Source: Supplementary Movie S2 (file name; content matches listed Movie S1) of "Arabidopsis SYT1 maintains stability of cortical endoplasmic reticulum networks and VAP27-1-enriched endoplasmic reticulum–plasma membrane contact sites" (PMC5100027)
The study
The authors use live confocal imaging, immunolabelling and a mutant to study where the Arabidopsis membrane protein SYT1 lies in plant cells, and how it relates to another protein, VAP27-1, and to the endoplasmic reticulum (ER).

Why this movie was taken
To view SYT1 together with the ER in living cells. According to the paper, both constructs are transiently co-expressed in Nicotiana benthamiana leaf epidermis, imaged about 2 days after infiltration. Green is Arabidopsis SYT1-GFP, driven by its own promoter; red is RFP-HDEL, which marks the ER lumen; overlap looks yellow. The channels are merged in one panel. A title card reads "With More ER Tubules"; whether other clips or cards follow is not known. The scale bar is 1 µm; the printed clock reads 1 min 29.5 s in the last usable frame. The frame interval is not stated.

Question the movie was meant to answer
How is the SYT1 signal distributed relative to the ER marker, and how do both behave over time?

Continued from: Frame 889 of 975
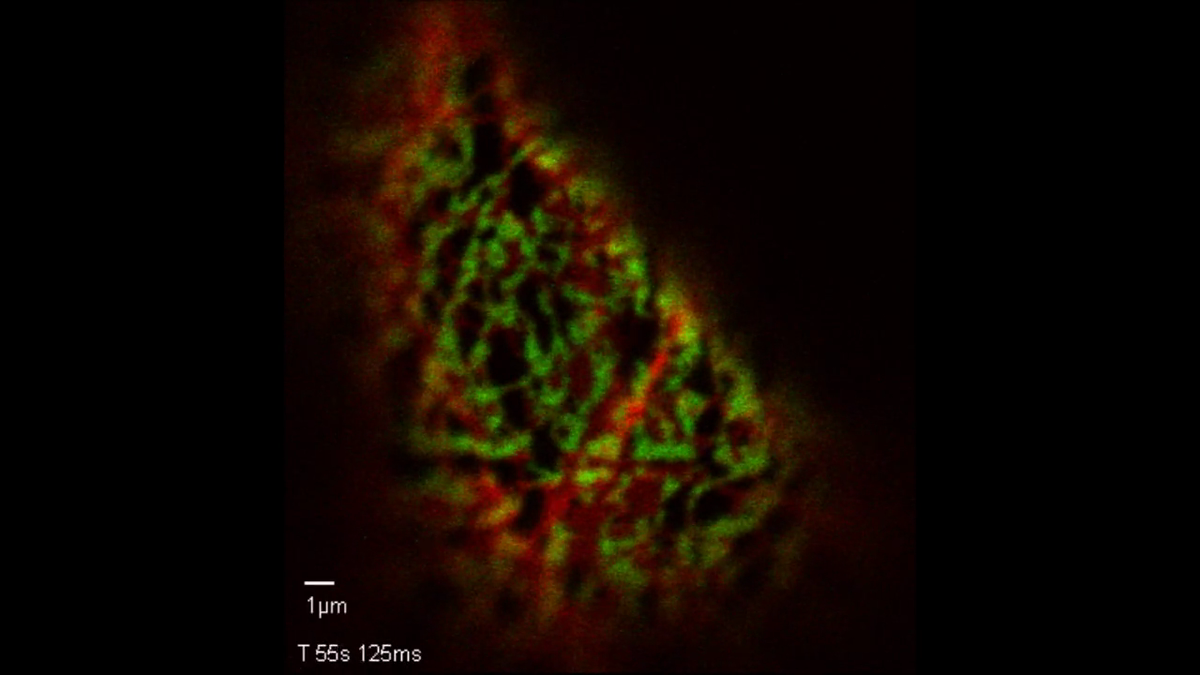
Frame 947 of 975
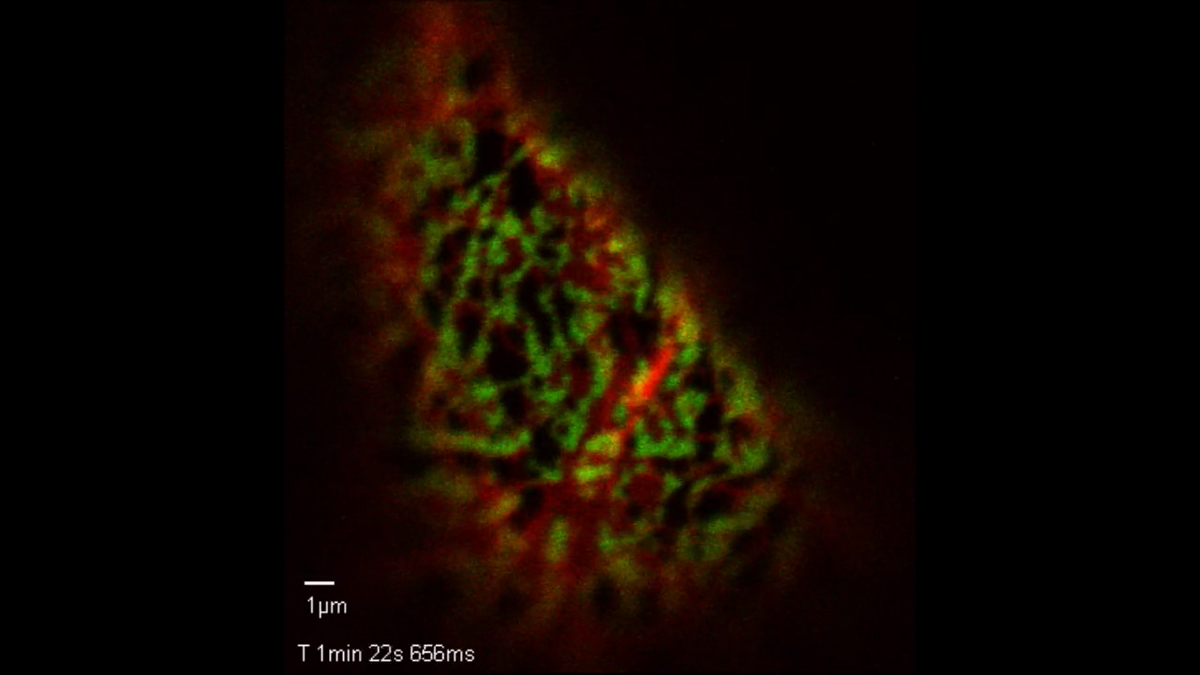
The lumen-rich strand keeps remodelling for another 27.5 s while the extended SYT1 mesh stays in place. RFP-HDEL thickens into a broad band by 62–69 s, with diffuse lumen spreading toward the two short SYT1 bars. By 76 s this band narrows and kinks, and by 83 s it is a compact bright rod with a thin tail, beside a dimmer parallel track. The distinct strand below the bars turns diffuse and dims. Actin–myosin sliding and lumenal flow probably drive this, although weaker RFP-HDEL at the margins suggests some focus drift or bleaching.

As the strand separates, a small SYT1 spot stands out between its two tracks, where the signals previously overlapped. SYT1 there neither moves nor brightens; only the lumen around it drops, by about 40% from 69 to 76 s. The bars, the comb-shaped patch and the long horizontal bar keep their sites. This is a stronger test than before, because lumen shifts sideways past SYT1 without dragging it, which favours anchoring. At about 7 s per reading, brief SYT1 movements could still be missed.

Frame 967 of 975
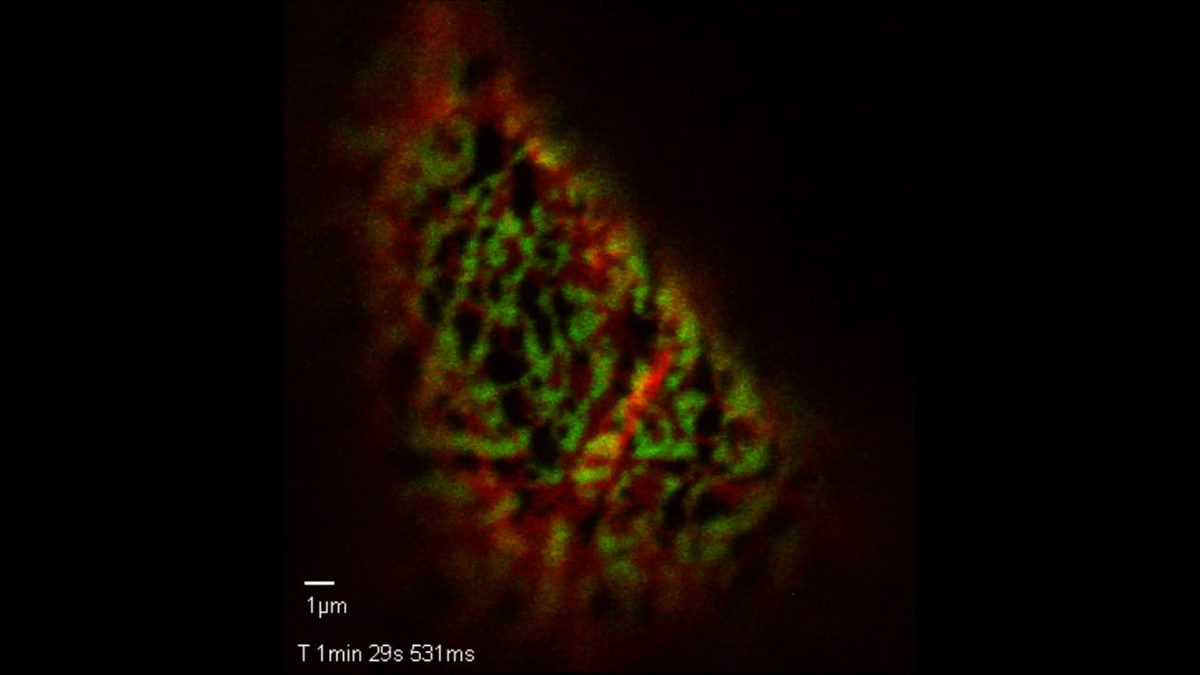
The lumen-rich strand redistributes in the last clock step, about 7 s, while the SYT1 mesh again holds its layout. RFP-HDEL was concentrated in a compact rod with a thin tail. It now fills that tail more evenly past the two short SYT1 bars, while the rod's upper end dims and pulls back slightly from the cell edge, so lumen has moved inward along the strand. Lumenal flow or actin–myosin sliding could both do this. The parallel track and the diffuse lumen below the bars dim, and lumen brightens in a patch nearer the edge; small focus changes may contribute. The SYT1 spot between the tracks stands out less only because lumen has come back around it; SYT1 there is unchanged.

Across the three recordings, SYT1 lies on or close to the ER but is enriched at sites that outlast nearby lumenal rearrangement. That favours anchoring, probably at the plasma membrane. This movie cannot show the contact itself, or whether SYT1 causes the stability.

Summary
The cortical ER of a leaf epidermal cell is a mobile membrane network that appears to be held at SYT1-rich sites while its lumen-rich parts rearrange. From other work, SYT1 is anchored in the ER membrane and binds the plasma membrane through its C2 domains (PMC8380656), and actin–myosin drives ER movement (PMC4033215). Three separate recordings show the pattern. In the tubular network (clock about 5–100 s), SYT1 patches stayed within about 0.25 µm while a lumen-rich tubule slid into its neighbour at 28–39 s and an RFP-HDEL band below one junction thickened by 66–72 s and thinned by 88 s. In the cisterna-rich region (0–69 s), the sheet spread by 20 s, loosened by 35 s and refilled by 39–44 s around a fixed SYT1 patch, while a neighbouring opening shrank from about 1.9 to 0.8 µm² and only partly reopened. In the region of extended SYT1 contacts (0–89.5 s), a nearly continuous SYT1 mesh kept its layout while a lumen-rich strand thickened, kinked, split and redistributed. Focus shifts, and SYT1-GFP bleaching of roughly 20–30%, contributed to some brightness changes.

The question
The movie answers this partly. Distribution is fairly clear: SYT1 lies on or very near the ER but is not proportional to RFP-HDEL. It is enriched in beads and patches on tubules (frames 91–373), in patches at sheet margins and beside gaps (467–687), and in an extended mesh (767–967), while other ER is lumen-rich and SYT1-poor. Over time, SYT1 sites keep their positions but can change shape, whereas lumen-rich ER remodels over seconds (219–317, 511–647, 889–947). Over about 55 s the SYT1 pattern stayed more similar to itself than the RFP-HDEL pattern in all three regions (correlations 0.72, 0.87 and 0.88 against 0.63, 0.59 and 0.62). Many ordinary tubules were also stable, and some SYT1-rich tubules moved. Plasma-membrane contact, molecular exchange and whether SYT1 causes the stability are not shown.

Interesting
1. SYT1-rich ER still contains lumen. RFP-HDEL was on average higher on SYT1's bars than in the gaps, even in the extended mesh, and looked faint mainly beside a much brighter lumenal strand; yet it did not rise in step with SYT1. The ER there may be partly flattened, but SYT1-GFP leaking into the RFP channel could also shape this relation. Correlative electron tomography, or a general ER-membrane marker, would test this.

2. Lumen came and went at fixed SYT1 sites. One SYT1 spot kept its place and brightness while lumen around it fell by about 40% and then partly returned (69–89.5 s), and one sheet loosened and refilled around its patch. The neighbouring opening did not recover its size, so the ER is not simply held in shape: tethers may fix points while membrane between them is free to move. I am fairly confident in the behaviour but not in this role. Latrunculin B would test actin dependence, and tracking in *syt1* mutants would test SYT1's role.

3. ER rich in SYT1 varied less in lumenal signal than SYT1-poor ER of broadly similar brightness, by about 15–30% in each region. However, the extended mesh was no steadier than the cisterna-rich region, so more SYT1 was not shown to hold more firmly. Confidence is low: each kind of region was seen once, and focus, dose and actin activity were not controlled. Inducible SYT1, with and without its C2 domains, combined with ER tracking and a plasma-membrane marker, would separate these possibilities.

